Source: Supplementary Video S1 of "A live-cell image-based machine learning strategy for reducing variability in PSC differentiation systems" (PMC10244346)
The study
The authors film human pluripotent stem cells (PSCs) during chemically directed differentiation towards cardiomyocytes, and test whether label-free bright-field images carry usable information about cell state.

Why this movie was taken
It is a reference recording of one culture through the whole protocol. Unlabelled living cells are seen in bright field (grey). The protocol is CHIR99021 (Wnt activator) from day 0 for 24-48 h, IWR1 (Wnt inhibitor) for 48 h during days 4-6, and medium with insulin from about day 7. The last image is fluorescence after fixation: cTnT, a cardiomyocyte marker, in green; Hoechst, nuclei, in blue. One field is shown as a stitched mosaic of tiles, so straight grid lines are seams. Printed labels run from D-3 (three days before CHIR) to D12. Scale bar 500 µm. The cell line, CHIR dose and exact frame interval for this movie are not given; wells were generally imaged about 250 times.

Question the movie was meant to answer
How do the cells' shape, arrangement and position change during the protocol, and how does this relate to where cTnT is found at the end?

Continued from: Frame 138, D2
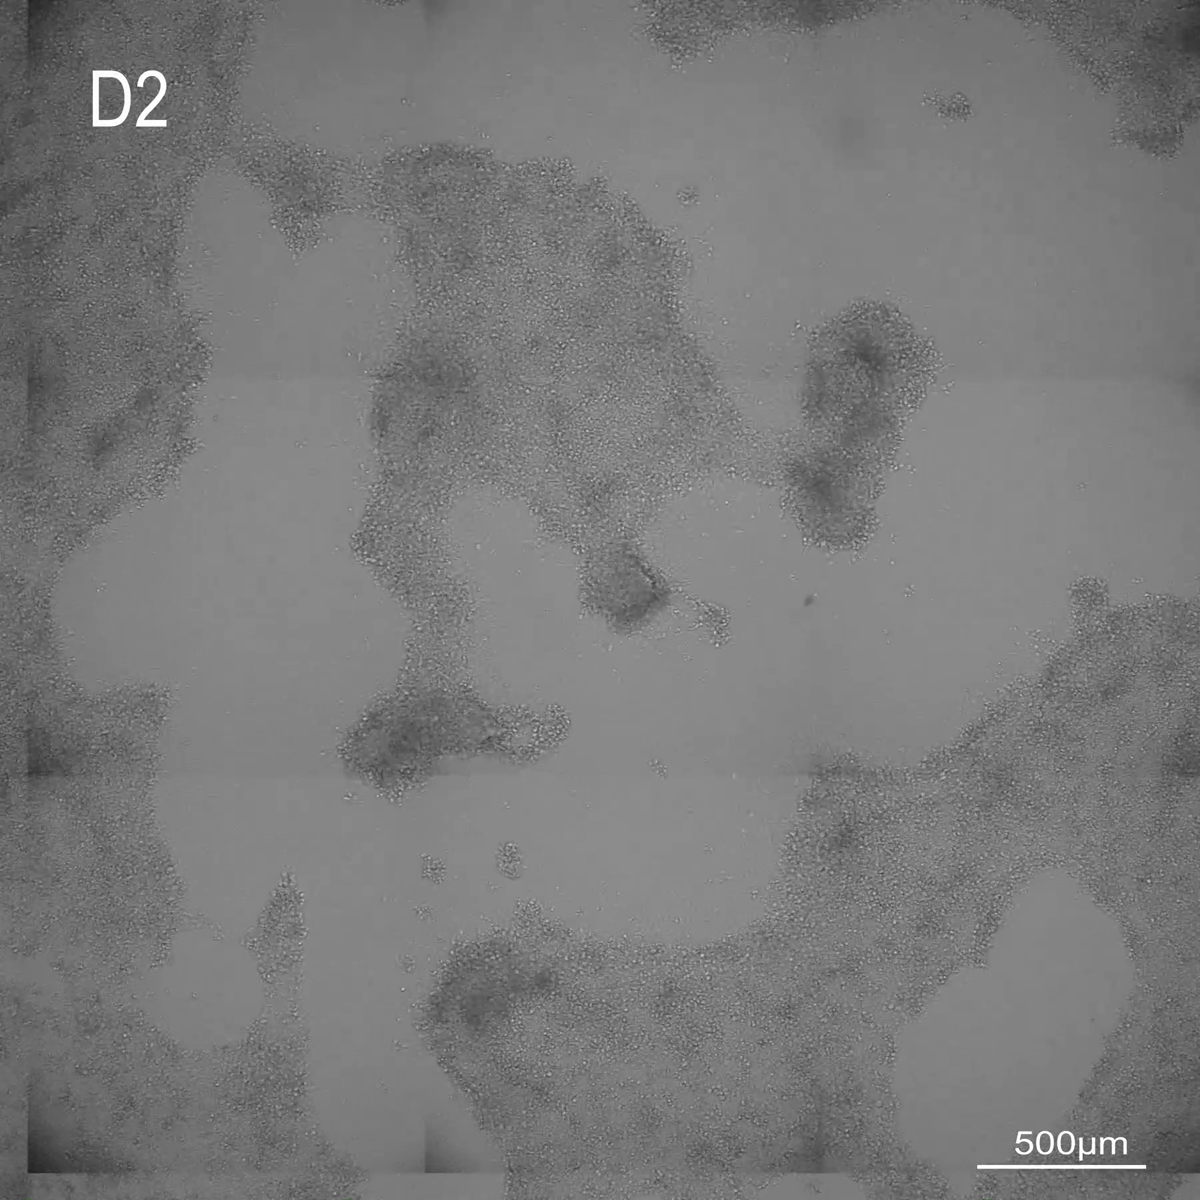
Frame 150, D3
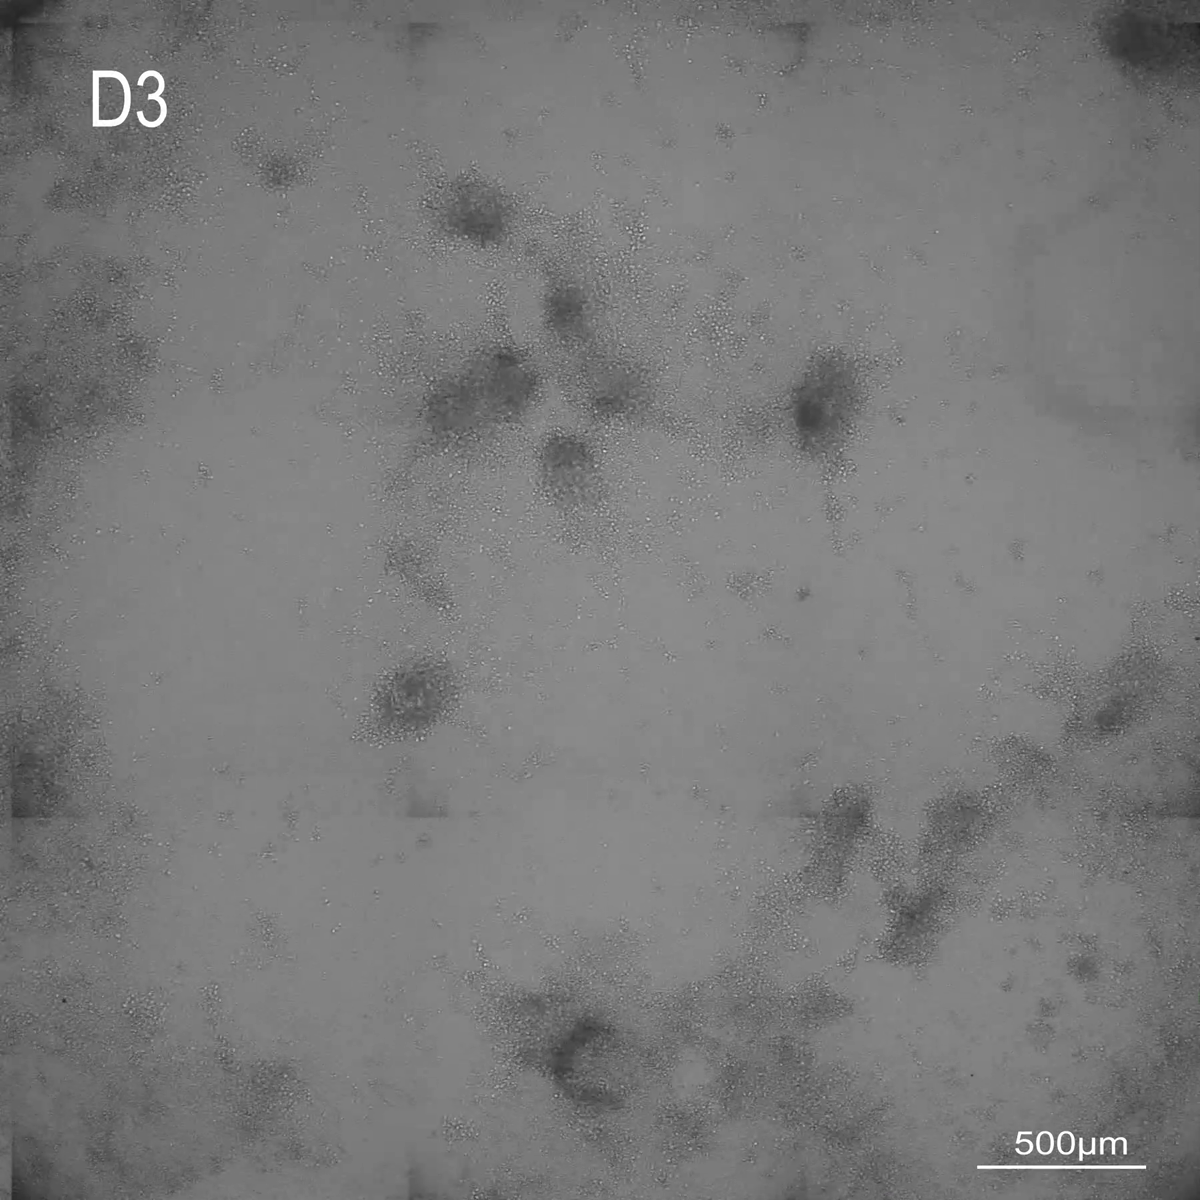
The sheets first lose their rounded cells, then break into thick clusters surrounded by dispersed cells. Partway through D2, the granular sheets abruptly become smooth and faint, while small rounded cells are scattered over the whole field, bare gaps included; most of these are gone by the next image. A medium change, perhaps removing CHIR, that stripped and washed away loosely held cells would explain this, with some re-flattening and a focus shift possibly contributing. The margins do not move back out, so the contraction I described on D1 is not visibly reversed.

Later in D2, the faint central sheet thins and tears into several masses roughly 150-350 µm across, and its bridge to the cluster below breaks. The lower-right sheet fragments similarly. Meanwhile, individual cells scatter into gaps that were bare. Stronger cohesion and contractility within clusters, alongside migration of loosened cells, would explain both outcomes. Dispersal fits the epithelial-mesenchymal change known in CHIR-induced mesoderm, but detachment or death may contribute. IWR1 is not due until about D4, so this remodelling probably precedes Wnt inhibition.

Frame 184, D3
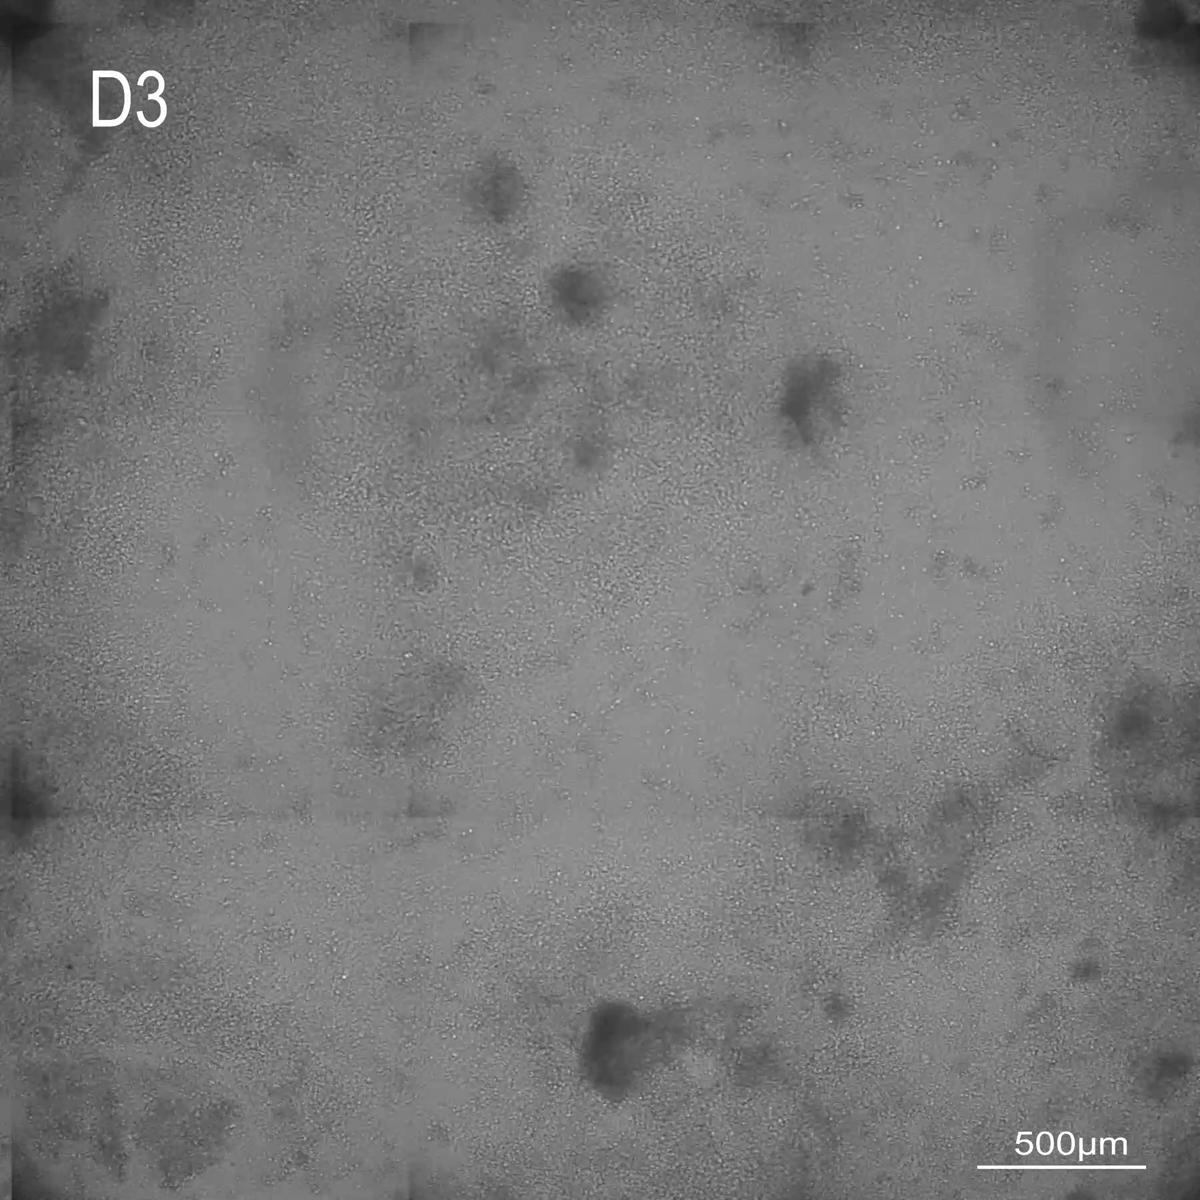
The culture is now dispersing from clusters into a nearly continuous layer, as expected if CHIR-induced mesoderm has become migratory, though bright field cannot show fate. The central-left mass, about 300 µm across at the start of D3, thins gradually until only faint patches remain, while finely granular cells fill much of the space around it. The cluster at lower left of centre also flattens. Migration and spreading out of clusters probably do most of this within a day, with division adding cells. A fairly abrupt loss of cell outlines early in D3 may reflect focus or handling, but the later filling is progressive.

Not all clusters dissolve. The upper-central mass briefly stretches toward its right-hand neighbour, then rounds up as that neighbour thins. The lower-centre arc condenses into a dense body, and the mass right of centre persists. Local cohesion and contractility probably still exceed spreading there. The strong cohesion I inferred earlier was therefore transient in many clusters.

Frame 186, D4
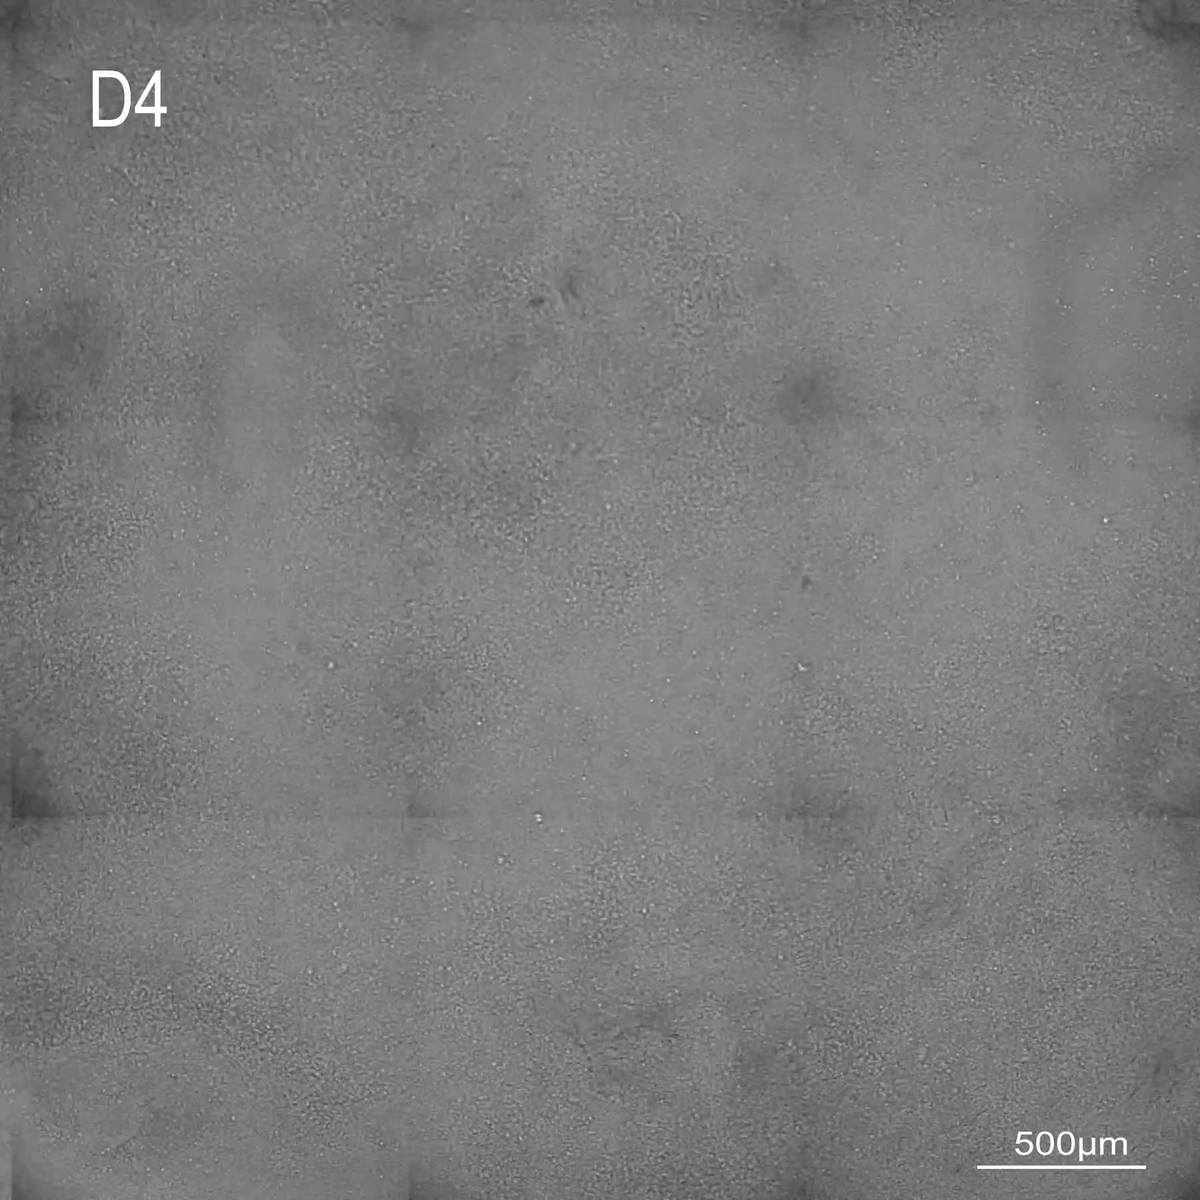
The culture loses most of its thick masses as it reaches the stage when IWR1 is due, leaving a flatter and more continuous-looking layer. The masses hold still through the last of D3, then nearly all fade in a single step at the D4 label. A medium change that carried off piled-up, weakly held or dying cells probably explains this better than gradual spreading, although a recording gap could hide rapid flattening and a focus shift could mute contrast.

Faint traces remain where the right-of-centre and lower-centre masses stood, and granular texture continues across the V-shaped cluster's former site, suggesting that attached cells stayed beneath or around them. My view that cohesion kept these masses in place now needs qualifying: their hold on the dish may have been weak.

Granularity still varies across the layer, so its density or thickness is probably uneven. No response to Wnt inhibition can be identified yet, and the frame does not show whether IWR1 is present.

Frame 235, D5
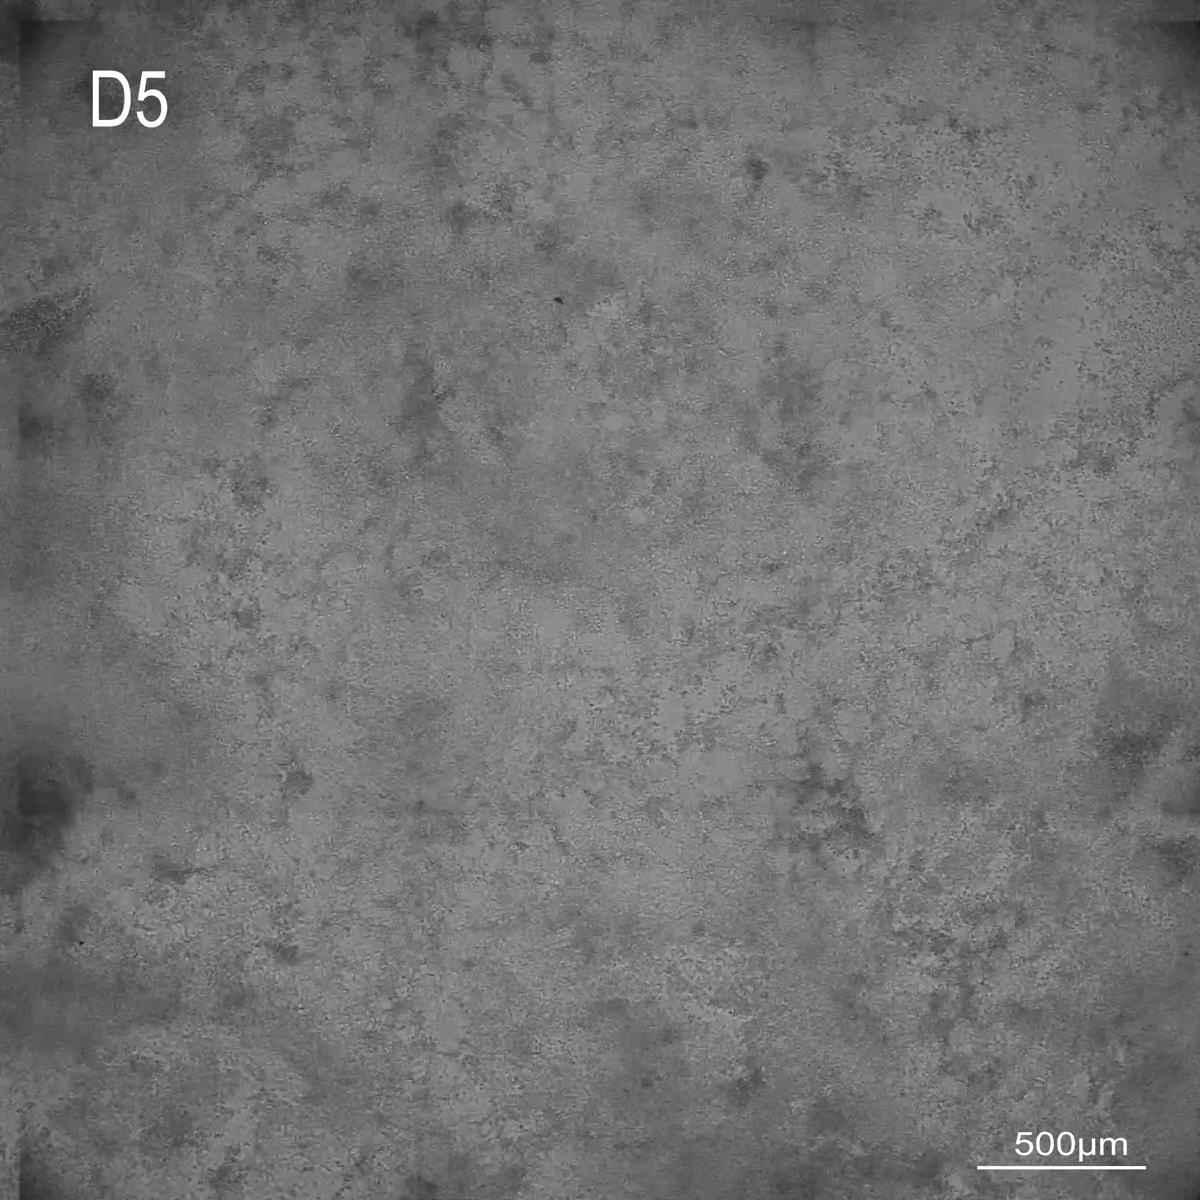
The nearly continuous layer is now breaking up into many small domains, probably as cells pack and pile up locally while neighbours stay thin. During D4 this begins gradually, with a few darker foci thickening, including one at the lower-centre mass's former site, which fits my inference that attached cells stayed there; small curled folds appear at some other former mass sites. Soon after the D5 label first appears, mottling sharpens abruptly across the field, so a medium change or refocusing may have exaggerated it. It then keeps developing through D5: patches roughly 70-180 µm across become more distinct and fine dark strands appear between some of them, most clearly toward the right and lower right.

Local proliferation, cohesion and contractility could all produce this pattern, and uneven cell loss or loose cells lying on the layer could contribute. The timing fits IWR1 treatment, when mesoderm in other work turns toward cardiac progenitors, but bright field cannot show fate or separate an IWR1 effect from crowding. The new patches are far finer than the early colonies, but they overlie faint, broader dark zones, including one where the central sheet stood, so the older geometry may persist beneath them.

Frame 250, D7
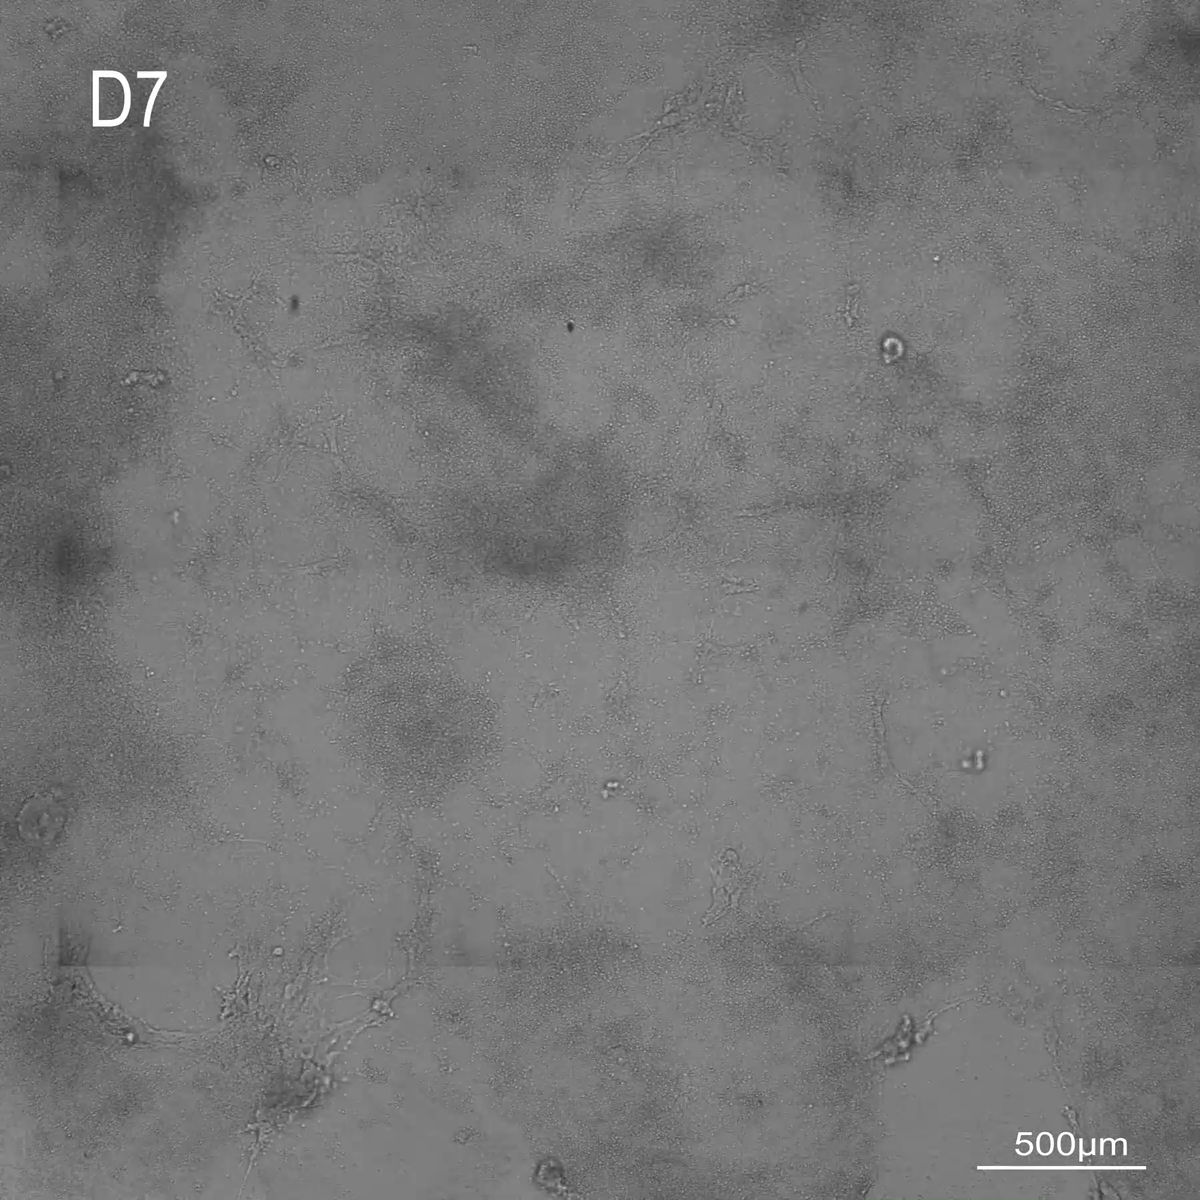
The layer is resolving into broad, densely packed domains joined by strands of cells. The fine mottling of D5 fades in one step at the D6 label, so I probably over-read it as packing; loosely held cells washed off in a medium change, or refocusing, could explain much of it. Broader domains then hold their places through D6, including one about 450 µm across left of centre that persists at D7. Right of centre, a curved strand about 350 µm long sharpens gradually, probably as cells align and pull along a shared line of tension.

At D7, after another abrupt step with a field shift, refractile clusters with radiating bundles appear at lower left and lower right beside smooth areas. Contraction and local tearing or detachment would fit, though these areas may still hold flat cells. IWR1-treated mesoderm typically forms cardiac progenitors by this stage, but neither the domains nor the strands reveal fate.

